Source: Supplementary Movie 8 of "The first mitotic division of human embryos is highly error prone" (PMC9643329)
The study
The authors film chromosomes live in fertilised human eggs donated to research, to see how they are handled in the first mitotic divisions. Most embryos had the zona pellucida removed and were stained with the far-red DNA dye SiR-DNA.

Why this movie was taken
It is a control for possible effects of the dye and of zona removal. A delayed-fertilisation (0PN) embryo, deselected from IVF treatment (embryo 3457), was instead injected with mRNA encoding H2B-mCherry, which labels chromosomes, about 3 h before imaging. Spinning disk confocal, 561 nm laser, 48 optical sections 1.5 µm apart. Single panel; the grey scale appears inverted, so darker means more H2B-mCherry. How the sections were combined for the movie is not stated. The methods give 15 min between stacks, but the printed clock (hours:min; 07:10 on the last usable frame, none on the first) does not fit this exactly, so the interval is uncertain. No scale bar is visible.

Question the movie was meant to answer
Without SiR-DNA or zona removal, how do the chromosomes behave over time in the first mitotic division?

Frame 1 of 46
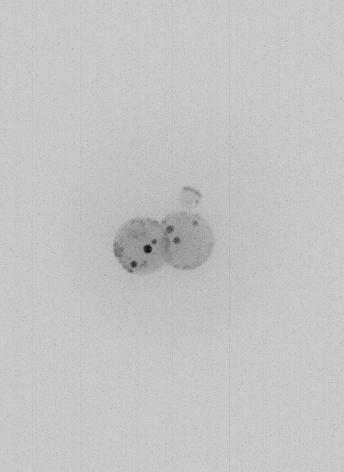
This is a fertilised human egg before its first division, with its two parental genomes still held in separate pronuclei. In mitosis, condensed chromosomes must attach to a bipolar spindle, align and separate so that each daughter rebuilds one nucleus. Human embryos are known to be error-prone here, and lagging chromosomes can form separate micronuclei. H2B-mCherry made from the injected mRNA joins chromatin, so the chromosomes can be followed without a DNA-binding dye or zona removal, testing whether such errors arise without those treatments.

The two rounded bodies in contact are most simply pronuclei, because a single, much wider and fainter disc of cytoplasm surrounds them. Both have imported H2B-mCherry throughout their nucleoplasm. Each also holds about three dense round spots, one strongly labelled in the first pronucleus and all fainter in the second. These are probably nucleolus precursor bodies wrapped in heterochromatin, as described in mouse zygotes (PMC7348780). Granules along the first pronucleus's outer edge suggest that its chromatin is starting to condense.

A third, far smaller body touches the second pronucleus and carries the same diffuse signal, with a rod of chromatin along its rim. It is probably a tiny extra nucleus holding one or a few chromosomes outside both pronuclei. A polar body lying over the zygote is less likely, since it would have to have received the injected message or its protein.

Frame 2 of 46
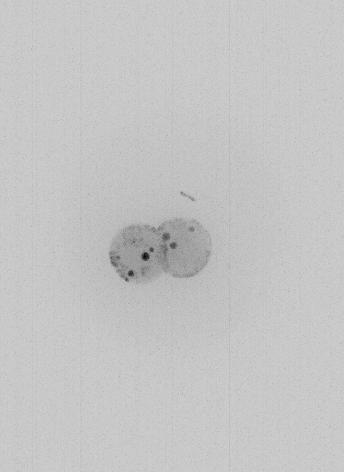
The tiny extra nucleus has probably lost its envelope while both pronuclei stay closed. Its rounded outline and diffuse H2B-mCherry have gone, falling to the level of the surrounding cytoplasm, and only a thin rod of condensed chromatin remains where it was. Loss of soluble label from around intact chromatin is what an opened nucleus would show. Small nuclei often have fragile envelopes in other cells, and in bovine zygotes even the two pronuclei commonly break down minutes apart (PMC8563290). A move out of the imaged sections would be expected to hide the rod too.

The pronuclei keep their dense spots in the same number, relative sizes and spacing while the group drifts slightly, and their nucleoplasm still holds far more label than the cytoplasm, so their import barrier is largely intact. In the more strongly labelled pronucleus, the patchy signal along the outer edge sharpens into distinct granules, which fits chromosomes condensing against the envelope in prophase. The other pronucleus shows only a thin labelled rim, so the two may not be condensing in step.

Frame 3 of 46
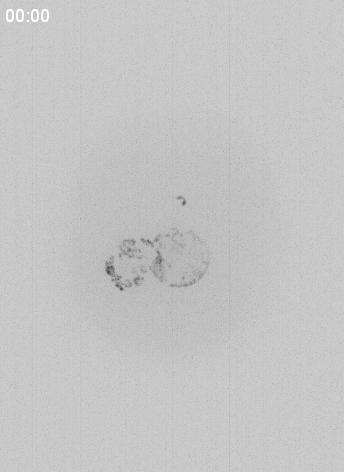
Both pronuclear envelopes have just broken down, and the clock starts here at 00:00. The diffuse H2B-mCherry that filled the pronuclei has gone and the cytoplasm around them has brightened by about a third, as expected when soluble label escapes into the zygote. The dense spots have also vanished, probably because the nucleolus precursor bodies disperse and release or rearrange their chromatin. A mere jump in reporter level would not empty the pronuclei and fill the cytoplasm together.

The chromosomes have not yet moved inward. They remain as condensed granules and short threads lying where the envelopes were, so the two round outlines persist as shells. The first genome is more strongly labelled and clumped, mostly on its outer side; the second forms a thin, more even rim; and chromatin from one or both lies along their contact. This arrangement fits late prophase chromosomes that were attached to the envelope until it opened.

The separate rod is now curved and thicker at one end, and still lies apart from both genomes, in line with chromatin that was outside the pronuclei before breakdown.

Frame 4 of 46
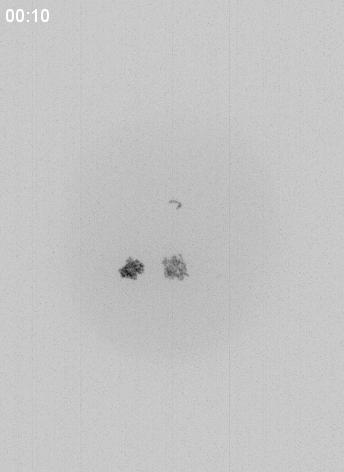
The zygote is in early prometaphase, and within ten minutes of envelope breakdown it has gathered each parental genome inward as a separate chromosome cluster. The two shells of peripheral chromatin are gone, replaced by two compact granular masses about half as wide as the pronuclei were, with rod-like chromosomes projecting from the looser one. Each mass forms within its own former pronuclear territory, so collection comes before the two sets meet.

What pulls the chromosomes together cannot be seen; in other zygotes and oocytes, actin or microtubule motors contribute. The two sets have not merged or aligned, and their parental identity is unknown. The unequal labelling was already present in the pronuclei, so it probably reflects packing or reporter loading rather than this step.

The curved rod stays apart from both clusters and is not swept inward with either. It probably lies too far from whatever gathers the two genomes, which would make it a chromosome left out of the initial collection.

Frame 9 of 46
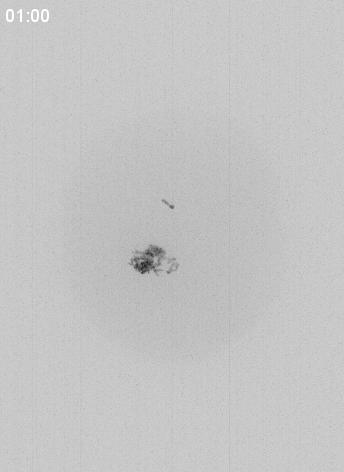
The zygote is bringing its two parental chromosome sets together and has begun reorganising them in prometaphase. After envelope breakdown, the two clusters first stay compact and hardly move, then converge from both sides after 00:20 until they touch at about 00:40. Their shape then changes: by 01:00 the shared border has blurred, chromosome arms stand out as separate threads, and part of the more weakly labelled set trails in a loose loop at the outer edge.

This switch from moving as blocks to loosening chromosome by chromosome probably reflects spindle microtubules capturing and pulling kinetochores individually, with motors such as dynein likely drawing the sets together beforehand. In mouse zygotes, each parental set first builds its own spindle, and separate spindles were clear in about 30% of mitotic bovine zygotes (PMC8563290); without labelled microtubules, that cannot be tested here. No metaphase plate has formed, and the outlying chromosomes in the loop may simply be late to congress, so they are not yet errors.

The nearby rod straightens but does not join or approach either set. Chromatin that began in its own small nucleus may still be outside the spindle's reach.

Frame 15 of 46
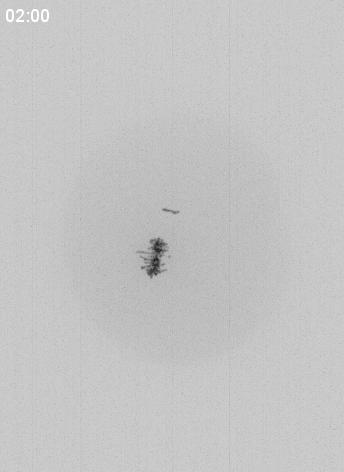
The zygote has converted its two chromosome clusters into one metaphase-like plate, implying that a largely bipolar spindle is now acting on both sets. Congression is fastest in the first half hour: the trailing loop shortens and joins by about 01:30, and a small piece standing off the opposite side at 01:10 is no longer separate by 01:20–01:30, so those outliers were late rather than lost. The plate then changes little overall, and no sister masses have separated by 02:00.

Chromosome arms stick out from both faces, roughly along the presumed spindle axis. A loop on one face at 01:40 gives way to straighter projections. Their centromeres may already lie at the plate with long arms trailing, or some chromosomes may still be poorly attached and oscillating; without kinetochore or microtubule labels, these cannot be separated. A faint speck beside the plate could be an unaligned chromosome or a protruding tip.

Two denser lobes within the plate suggest that the parental sets still lie partly side by side, though the labels cannot identify them. The rod turns and straightens but remains unincorporated, so this one chromosome or fragment has failed to congress while all the others reached the plate.

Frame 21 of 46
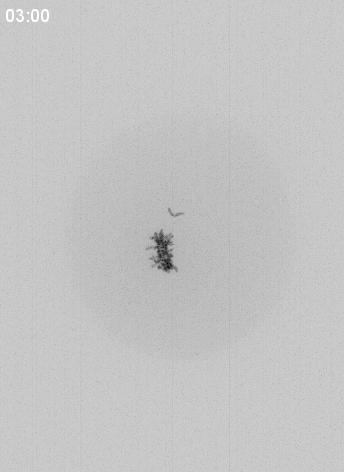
The zygote is still holding its chromosomes in a metaphase-like plate, three hours after envelope breakdown, with no sister separation. The spindle has evened the plate out: its two dense lobes merge into one continuous band by about 02:20, so the parental sets no longer form obvious blocks, though they may still occupy separate territories. The speck beside the plate meets it by then, probably a late chromosome or a protruding arm. By 03:00 the long projections look shorter and stubbier, perhaps from continued compaction. The delay could reflect spindle checkpoint signalling or simply slow spindle maturation; in mouse zygotes the checkpoint is reported to be inefficient (PMC10965688), so it cannot be assumed to be holding this plate.

The outlying rod now behaves like a single uncongressed chromosome. Between 02:50 and 03:00 it bends into a V with its apex toward the plate, as a two-armed chromosome would if pulled at its centromere. Its gap to the plate also halves, from about one rod length at 02:10 to half of that, although much of this comes from the end of the plate extending toward it. One frame cannot prove spindle attachment, since it also bent earlier.

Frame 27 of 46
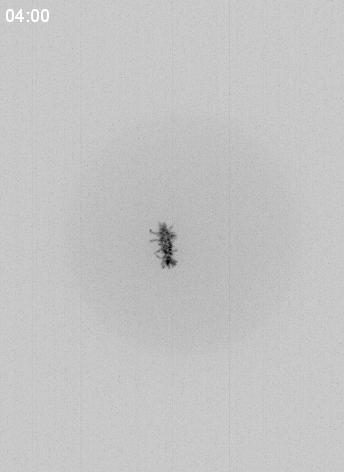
The zygote has recovered its last outlying chromosome and still holds the whole set in metaphase. From 03:00 the V-shaped rod closes its two arms and moves apex-first to the end of the plate, touching it at about 03:20 and becoming indistinguishable from it by 03:30. Travel led by the bend is what a chromosome pulled by its kinetochore would show, so this was a very late-congressing chromosome in the zygote's cytoplasm. Microtubules probably captured it only once they reached that far. Whether both sister kinetochores are now correctly attached cannot be seen.

The plate then tightens slightly into a narrower band, while thin arms, one hooked, still trail from its faces. Sisters have not separated by 04:00, at least half an hour after the straggler joined. If its unattached kinetochore was sustaining checkpoint signalling, as known in other cells, that signal may take time to fade, or other attachments may remain faulty.

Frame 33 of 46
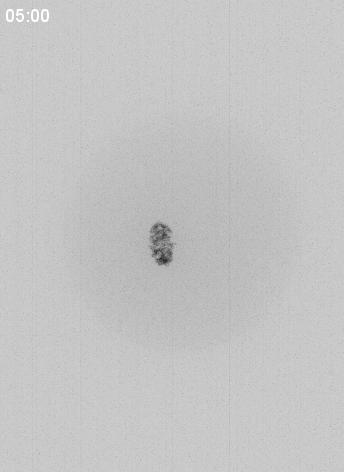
The zygote has probably just entered anaphase, about five hours after envelope breakdown. The metaphase plate holds almost unchanged until 04:50, with chromosome arms and a loop still protruding from its faces. By 05:00 it has abruptly become a broad, fainter oval, widened along the presumed spindle axis but no longer from end to end. Most protruding arms have vanished from both faces, as expected if separated sisters now move outward centromere-first, drawing their arms inward behind them.

Known from other cells, silencing of the checkpoint lets APC/C activate separase, which cuts cohesin on all chromosomes nearly together; that would suit this sudden change. The last straggler joined some 80–100 minutes earlier, so its arrival alone did not trigger separation promptly.

Two sister masses are not yet resolved, so plate tilting or decondensation without segregation remains possible. The pale waist runs along the spindle axis, so it is not the anaphase gap, and the chromatin in the middle cannot yet be called lagging.

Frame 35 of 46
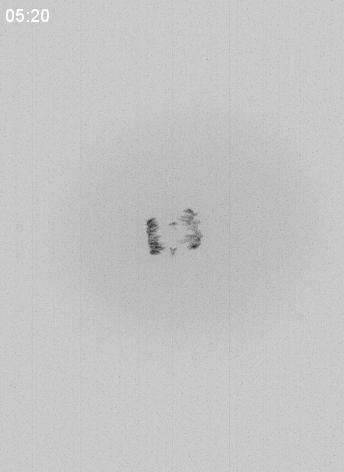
The zygote is in anaphase, but at least two pieces of chromatin are lagging at the spindle midzone. The broad oval at 05:00 was therefore early separation, not decondensation or tilting: by 05:10 it has opened into two facing arcs, and by 05:20 these are clearly further apart. Arms trail inward from both sets, as expected when kinetochores lead toward the poles.

At 05:10, chromatin still links the arcs at one end, and a piece lies inside the other. These probably become the two isolated bodies at 05:20, one V-shaped and one stretched along the spindle axis. The stretched one would suit merotelic attachment, a kinetochore pulled from both poles, which the checkpoint usually misses in other cells; unresolved sister linkage is an alternative. Whether either includes the late-joining chromosome cannot be traced.

One daughter set is flat and compact, the other curved and ragged, so segregation is uneven. These laggards arise without SiR-DNA or zona removal, but they may still rejoin.

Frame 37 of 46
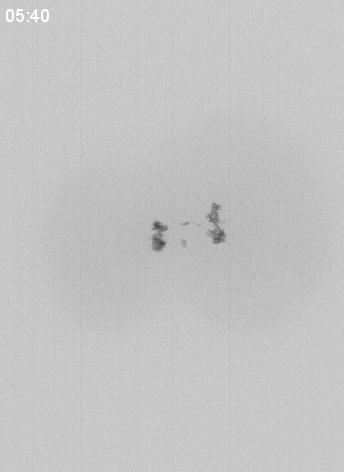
The zygote is moving from late anaphase into telophase and has begun cytokinesis with its lagging chromatin still in the midzone. The daughter sets keep parting at a nearly steady rate, each ten minutes adding about a third and then a fifth to their distance. This probably reflects spindle elongation (anaphase B): the cell lengthens along the same axis by 05:30, before any clear indentation, and a furrow pinches its faint outline into two unequal lobes by 05:40. The furrow lies beside one daughter set rather than midway between the two, so it does not line up with the spindle midzone, at least in this projection.

The laggards have fallen further behind. The stretched body is accompanied by a second, smaller piece at 05:30, and the two draw apart along the spindle axis by 05:40. They could be sisters separating late, or a merotelically pulled chromatid being stretched or broken; their unequal size does not decide it. The V-shaped body becomes a rounder, fainter lump, so it is probably compacting or decondensing where it was left.

Both daughter sets lose their trailing arms and clump into two lobes each. These could be parental territories or simply uneven packing, which may favour separate or lobed nuclei. Neither nuclear envelopes nor micronuclei can be identified yet.

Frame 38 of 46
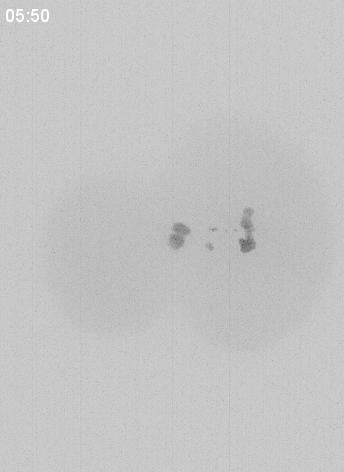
The zygote's two daughter chromosome sets are in telophase, decondensing and probably starting to re-form nuclear envelopes, out of step with each other. One set has lost its granular chromosome texture and become two smooth, rounded, abutting bodies. The other is still elongated, with one smoother part and one dense, clumped lobe. The shape suggests lobed or split nuclei, but envelopes are not labelled.

The sets keep separating, by roughly a fifth, while both main laggards stay in the midzone. The smaller axial piece moves closer to its nearer set and away from its partner, with a faint speck between them. This favours opposing pulls on separating sisters or on one stretched chromatid, and its rejoining remains possible.

The furrow is deeper but stays in the same place, while the whole chromatin group shifts toward the larger lobe, so the nearer daughter set now lies just past the furrow plane, inside that lobe. Because the cell outline and constriction barely move, the chromatin has probably been displaced within the cytoplasm, perhaps by cortical pulling or flow during ingression. Tilting with the two at different depths remains possible, so each daughter cell's inheritance is uncertain.

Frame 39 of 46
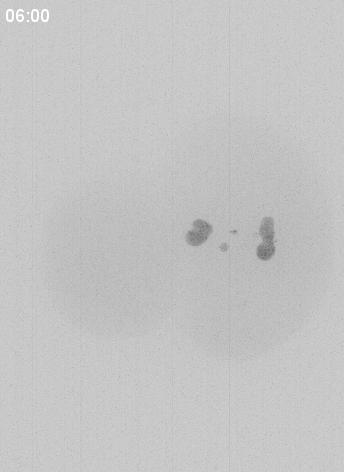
The zygote is rebuilding nuclei in late telophase, and poleward separation has stalled. Both daughter sets are now broader and smooth-edged, as expected if chromatin is decondensing inside new envelopes and nuclear import is swelling them. The slower set has largely caught up: its clumped lobe has become a round body, still touching a paler, oval one. In its sister, two abutting bodies have merged into a bean shape, so separate lobes need not remain separate nuclei.

The two main laggards stay between them. One has rounded and paled, which suits an early micronucleus, while the other remains small and compact. The smaller axial piece near the slower set is no longer distinct; it may have rejoined that set or faded.

The whole chromatin group has moved together deeper into the larger lobe, so both sets now appear on the same side of the furrow. The constriction and outline again hardly shift, which favours real movement of the chromatin through the cytoplasm over rotation of the whole embryo, though lobes overlapping in depth could still mislead. If the furrow closes like this, it could leave one binucleate cell and one without a nucleus.

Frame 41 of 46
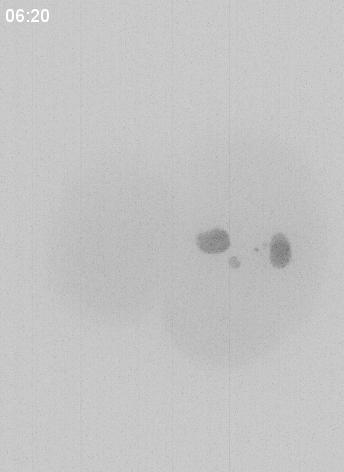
The zygote's daughter chromatin is consolidating into two interphase-like nuclei, while three small pieces remain excluded between them. The bean-shaped set fills in its notch by 06:10 and becomes a broad oval. The slower set is still two-lobed at 06:10 but a single smooth oval at 06:20, probably because a lobed nucleus rounds up as import swells it, or its lobes fuse; tilting so that one lobe hides the other could look the same.

The paler laggard enlarges and turns slightly two-lobed, strengthening the micronucleus reading, though its envelope is unlabelled. A faint body is again visible beside the slower set, so the axial piece probably decondensed rather than rejoined. The compact piece drifts toward that nucleus while the paler one stays near the other, perhaps carried by remnants of the spindle or cytoplasmic flow.

Both nuclei still project over one lobe and the other looks empty, but the lobes' outlines also change, so embryo rotation remains possible.

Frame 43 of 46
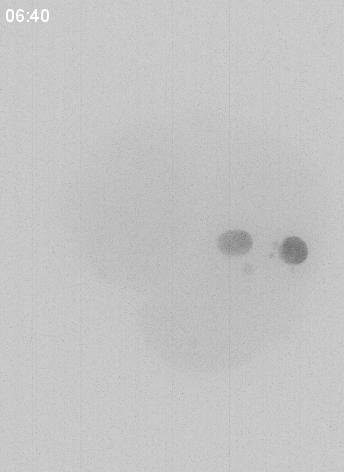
The zygote's daughter nuclei have settled into a rounded, interphase-like form, and the left-behind chromatin still has not joined either one. The slower nucleus changes from a tall oval to a nearly circular disc by 06:40, probably because import is swelling a sealed envelope, although a turn toward its end-on view would also shorten it. Its sister becomes slightly larger and paler.

The paler laggard fades alongside that sister, while the compact and faint pieces beside the slower nucleus dim at 06:30 and return at 06:40. Such fading therefore probably reflects depth or decondensation rather than chromatin loss. All three remain separate, strengthening the micronucleus reading, though envelopes are unlabelled.

The cytoplasmic lobes shift and overlap more, so the embryo is probably turning or its cells are rearranging. The region holding both nuclei is longer than its partner and may contain overlapping cells; its apparent binucleation is thus unproven, as is the other lobe's lack of a nucleus.

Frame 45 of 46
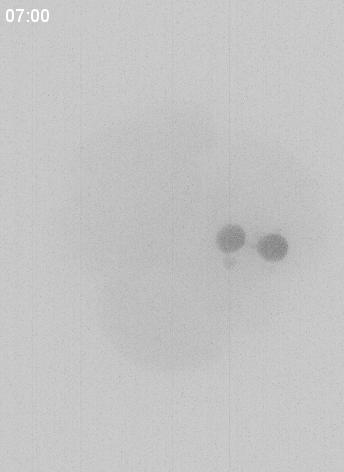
The two daughter nuclei are becoming alike and drawing closer together, as expected of interphase nuclei still expanding. The slower nucleus pales and enlarges slightly, which fits continuing decondensation, while its oval sister rounds to a similar disc by 06:50, through import or a turn.

The gap between their centres shrinks by nearly a third, mostly by 06:50. Microtubules can reposition nuclei in embryonic cells, but the cytoplasmic lobes shift at the same time, and human blastomeres are known to move against each other after the first cleavage (PMC6521525). Movement or foreshortening by rotation could therefore explain much of the approach.

The paler laggard now almost touches the sister nucleus, yet its outline stays distinct, so this is probably a micronucleus beside it rather than fusion. Between the nuclei, the compact piece fades and only one faint body is clear by 07:00; depth, decondensation or overlap are likelier than loss.

The cytoplasm now suggests three overlapping lobes, perhaps a third cell or fragment, but no boundary is clear enough to assign the nuclei to cells.

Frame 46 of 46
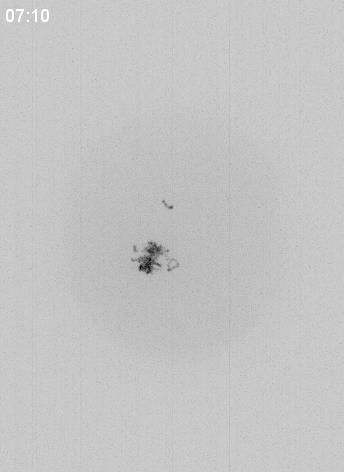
The zygote is almost certainly shown here back in prometaphase, not entering a second mitosis, despite the 07:10 clock. A real re-entry would require two smooth interphase nuclei to condense, merge and rebuild the earlier arrangement within ten minutes, while cleaved cytoplasm became one round disc again. Instead, two touching chromosome clusters, an outlying loop and the isolated rod closely match the state near 01:00, so this frame is probably out of sequence and says nothing about the nuclei after 07:00.

As an earlier view, it shows several chromosomes still outside the main mass, and the rod within the zygote's outline, consistent with its later capture.

The last reliable outcome is therefore two interphase-like nuclei with probable micronuclei beside them. Late congression and lagging chromatin can thus arise without SiR-DNA or zona removal, although one delayed-fertilisation embryo cannot show how often, and injection or illumination may contribute.

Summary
The zygote must bring two parental genomes onto one spindle, split every chromosome and rebuild one nucleus per daughter. The first two frames, unclocked and before time zero, show H2B-mCherry in two pronuclei and probably in a tiny extra nucleus, which seems to open first. By 00:00 the pronuclear envelopes have broken down: their soluble label spills into the cytoplasm while chromosomes still lie where the envelopes were. By 00:10 each genome is gathered into its own cluster. These touch by about 00:40, loosen in prometaphase and form a plate between 01:30 and 02:00. One outlying chromosome joins only at 03:20–03:30. The plate holds until 04:50, perhaps under checkpoint control or while the spindle matures. Sister sets begin separating at about 05:00 and are clearly apart by 05:20, with chromatin lagging between them. Furrowing shows by 05:40, beside one daughter set rather than midway between them, and both sets then lie on one side of it. Both decondense from 05:50 and look like interphase nuclei by about 06:20–06:40, with small bodies left beside them to 07:00. The last frame probably repeats a view near 01:00–01:10. This clock steps by 10 min, but companion H2B-mCherry recordings step by 15; if stacks here were also 15 min apart, these times are underestimates.

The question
The movie answers this clearly for one embryo. Without SiR-DNA or zona removal, chromosomes gather, align slowly and segregate in one wave, but imperfectly. Late congression shows from 01:00 to 03:30 (frames 9–24), a prolonged plate to 04:50 (frame 32), and anaphase at 05:00–05:40 (frames 33–37), with at least two chromatin pieces lagging. Two companion H2B-mCherry embryos segregate their chromosomes earlier, at about 02:15–02:30 and, in a multipolar division, 03:30–03:45, so the long mitosis here is not a constant effect of injection. The lagging pieces remain outside the nuclei afterwards (frames 38–45), probably as micronuclei, though envelopes are unlabelled. Such errors therefore do not require dye or zona removal. The movie cannot give their frequency, exclude effects of injection, light or delayed fertilisation, or show which cell inherited each nucleus.

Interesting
1. The late chromosome may come from a third, tiny nucleus. In frame 1 it edges a small rounded body with nucleus-like diffuse signal, which is gone by frame 2, one frame before the pronuclei empty. Meiosis or pronuclear assembly may have excluded it. Fairly confident it began outside the pronuclei; moderately confident of the tiny nucleus. Test: label lamin or nuclear pores from fertilisation, and genotype the chromosome.

2. Anaphase starts about 80–100 min after that chromosome joins, yet chromatin still lags. The checkpoint may have been satisfied by merotelic attachments, which it often misses in other cells, or may be weak, as reported in mouse zygotes (PMC10965688). Low to moderate confidence. Test: image kinetochores, microtubules and Mad1 or Mad2 together, or inhibit Mps1.

3. The division plane may miss the spindle midzone. From 05:40 to 06:00 the constriction hardly moves while the chromatin shifts into the larger lobe, so one cell could receive both nuclei. Overlap in depth and a possible third lobe keep confidence low to moderate. Test: membrane label with full depth data.

4. Parental genomes may stay partly apart through division. Two clusters precede a two-lobed plate, a waisted oval at 05:00 and two-lobed daughter sets before rounding. The plate looked continuous at 02:20–03:00, so confidence is low. Test: parent-specific chromatin marks or allele-specific FISH, with spindle labelling for dual spindles.

